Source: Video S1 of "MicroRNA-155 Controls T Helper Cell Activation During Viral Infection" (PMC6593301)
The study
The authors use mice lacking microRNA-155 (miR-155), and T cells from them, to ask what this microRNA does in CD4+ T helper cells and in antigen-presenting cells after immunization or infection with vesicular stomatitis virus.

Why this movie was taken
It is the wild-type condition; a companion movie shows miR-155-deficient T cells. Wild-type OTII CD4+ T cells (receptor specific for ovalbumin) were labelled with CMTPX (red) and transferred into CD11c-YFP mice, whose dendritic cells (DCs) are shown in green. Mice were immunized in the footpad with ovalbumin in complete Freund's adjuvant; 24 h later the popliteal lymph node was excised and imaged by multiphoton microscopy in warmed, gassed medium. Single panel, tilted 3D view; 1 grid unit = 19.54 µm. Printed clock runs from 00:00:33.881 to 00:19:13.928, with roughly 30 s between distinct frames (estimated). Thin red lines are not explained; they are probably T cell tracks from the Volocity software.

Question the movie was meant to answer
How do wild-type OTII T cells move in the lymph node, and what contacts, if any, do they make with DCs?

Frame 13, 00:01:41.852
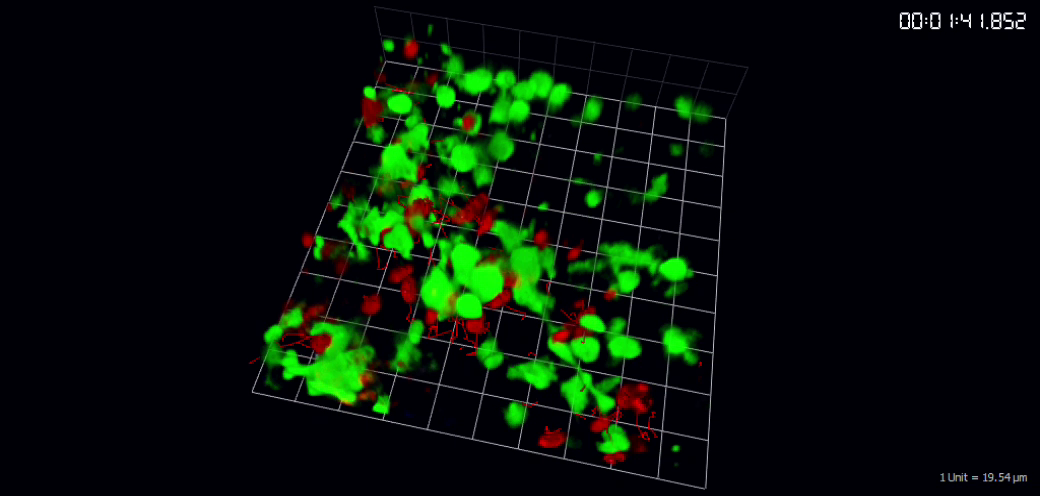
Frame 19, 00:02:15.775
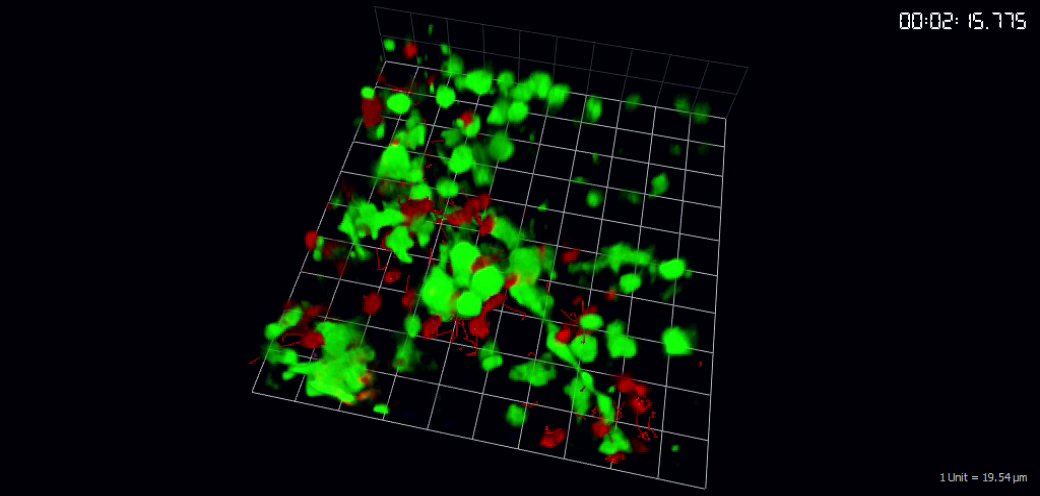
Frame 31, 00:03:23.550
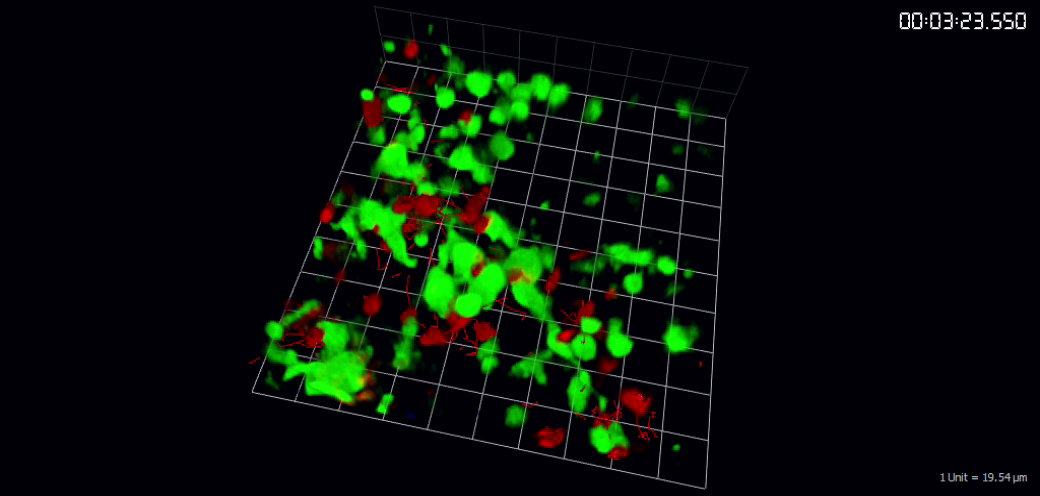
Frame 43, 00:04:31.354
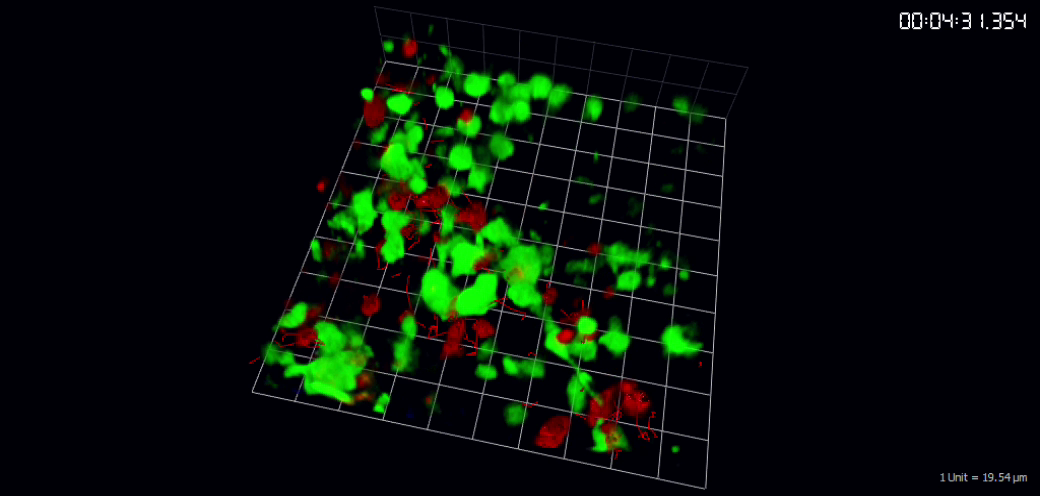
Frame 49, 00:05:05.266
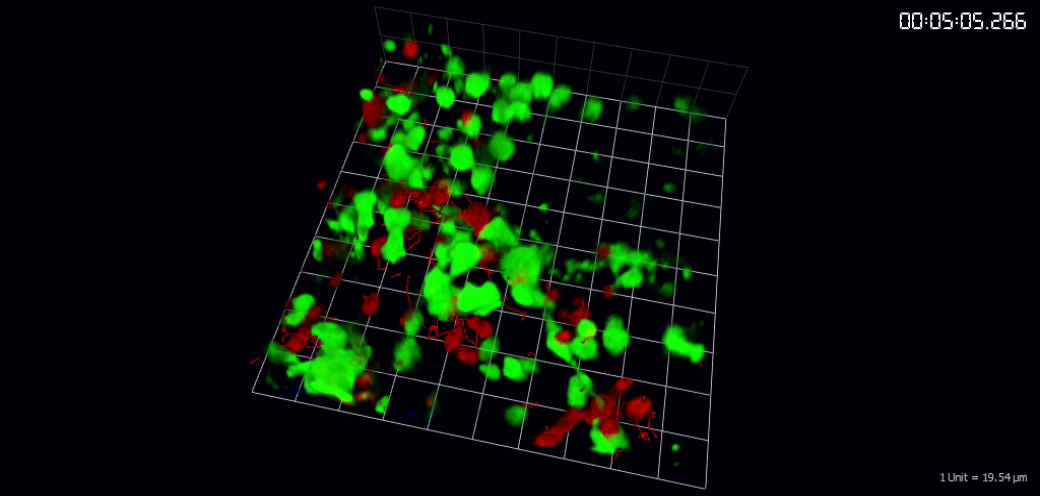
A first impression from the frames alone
A small CMTPX-positive focus stays on or in one DC for many minutes. Frames: from about 01:07 a small patch of mixed CMTPX and YFP sits low on this DC. From 06:13 to 08:28 it is a compact spot much smaller than the T cells, beside a notch in the DC. It stays at about the same place as the DC changes shape and as the neighbouring cluster joins and leaves it. A faint mixed patch is still there up to 13:00, and it fades by 13:34. The notes mention this overlap only at its end. Established: DCs can take up cell debris, and T cells and antigen-presenting cells can exchange membrane. Inference: it could be a T cell fragment, a T cell tip set into a DC pocket, captured T cell membrane, or part of a T cell lying behind the DC. Small size and stable position on a deforming DC make chance overlap less comfortable as the only explanation.

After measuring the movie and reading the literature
Red spot is probably a half-hidden T cell
A small red spot that seems to sit on one dendritic cell for about nine minutes is more likely the visible part of one or two ordinary T cells resting against or between dendritic cells than a fragment the dendritic cell has taken up, but the movie cannot settle it.

The test that would decide this cannot be run: the movie is a rendered, tilted view without optical sections, so whether the red lies inside, between or behind dendritic cells (DCs) is not seen. What follows concerns one spot on one DC.

The spot is real. From 04:31 to 13:34 its peak, where detectable, stays within about 16 x 10 pixels, and it is well above the red that DCs show by themselves in 13 of 18 volumes.

Is it a fragment? Its history argues against it. From 01:41 to 03:23 a T-cell-bright red body sits at this DC edge. It can be followed into the spot in 13 of 13 steps of 7.6 pixels or less up to frame 91, and as it goes its uncovered part shrinks: from 36% of the bright area over almost no green at frame 19 to none by frame 37. In frames 67-85 some red is seen in a green-poor cleft between the upper DC body and the lower lobe. Peak brightness reaches that of a free T cell in 9 of 18 volumes.

Several measurements do not help or go against this. In 9 of 18 volumes the spot is dimmer, and in 12 of 18 smaller, than the free T cell used for comparison. Free red objects vary so widely (quartiles 138-387 pixels, 198 objects) that size cannot prove a whole cell. Red falls as green rises (rho -0.78), but 3 of 20 control boxes did the same. Red that I first took to lie beyond the DC edge at frame 79 is in the cleft itself, so that point is withdrawn. Two peaks at times suggest two T cells. The signal nearly vanishes around 11:18-11:52, so the last episode may be another cell.

Stillness is not special: a T cell in the open is about as steady. The paper plots red/green overlaps up to about 20 min, never mentions fragments, engulfment or uptake, and PMC6682365 reports OT-II conjugates of at least 20 min with antigen-loaded DCs in this node. The mutant movie shows no similar embedded object but has far fewer red cells.

I judge one or two T cells resting at, and partly covered by, DCs most likely (75%, inference). Enclosure (10%) or a fragment or remnant (8%) remain possible. Under the preferred reading nothing is new; rendered overlap can make a T cell look like a piece of one.

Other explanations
Whole T cell in a DC pocket, or engulfed: about 10%. For: green on most sides. Against: green-poor red in the cleft in frames 67-85. Not separable without sections.
T cell fragment or captured membrane: about 8%. For: small bright spot, dim in half the volumes. Against: it starts as a T-cell-bright, T-cell-sized body at that edge. A remnant left behind after a T cell moved off is not excluded.
Unrelated T cells passing in turn (mainly frames 97-139): about 5% for the whole event, more likely for the late part alone.
Autofluorescence or bleed-through: about 2%. Against: DC red is 15-28, focus peak 83 or more in 13 of 18. A dimmer fixed dot in another DC (434,289; R about 25-85, 0-92 px) fits debris or autofluorescence better, and shows that the footprint measure does report small objects as small.

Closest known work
Nearest: PMC6682365 (passages opened): OT-II T cells form conjugates lasting at least 20 min with OVA-peptide-loaded DCs in popliteal lymph node; nearly all OT-II contacts with loaded DCs exceed 5 min. Same: long OT-II-DC contacts in this node. Differs: transferred BMDCs, intravital, not CD11c-YFP with CFA/OVA. What is left as new: nothing under the preferred reading.
PMC6593301 (source, passages and Figure 4 opened): plots overlaps of this length.
PMC5501581 (passages opened): CD8 T cells take DC membrane; opposite direction.
PMC7057271 (abstract opening only): hepatocytes engulf live CD4 T cells; other host cell.
PMC8231098 (abstract opening only): review listing DCs among cells that perform trogocytosis.

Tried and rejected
First crop aimed at the wrong DC. Wide-window peak search jumped to neighbours or track lines; replaced by a seeded tracker. Claim of red beyond the DC edge at frame 79 withdrawn after a check. Testing whether that outer red joins the focus or the neighbouring T cell: joined to the focus in 5 of 5 volumes and never to the neighbour, but a smooth slope makes this nearly automatic. Red/green anticorrelation not specific (3 of 20 control boxes). Focus against DC right edge r = -0.36, weak because the edge barely moves. S2 blob count not a matched control. Searches for DC uptake of T cell pieces gave no direct match.

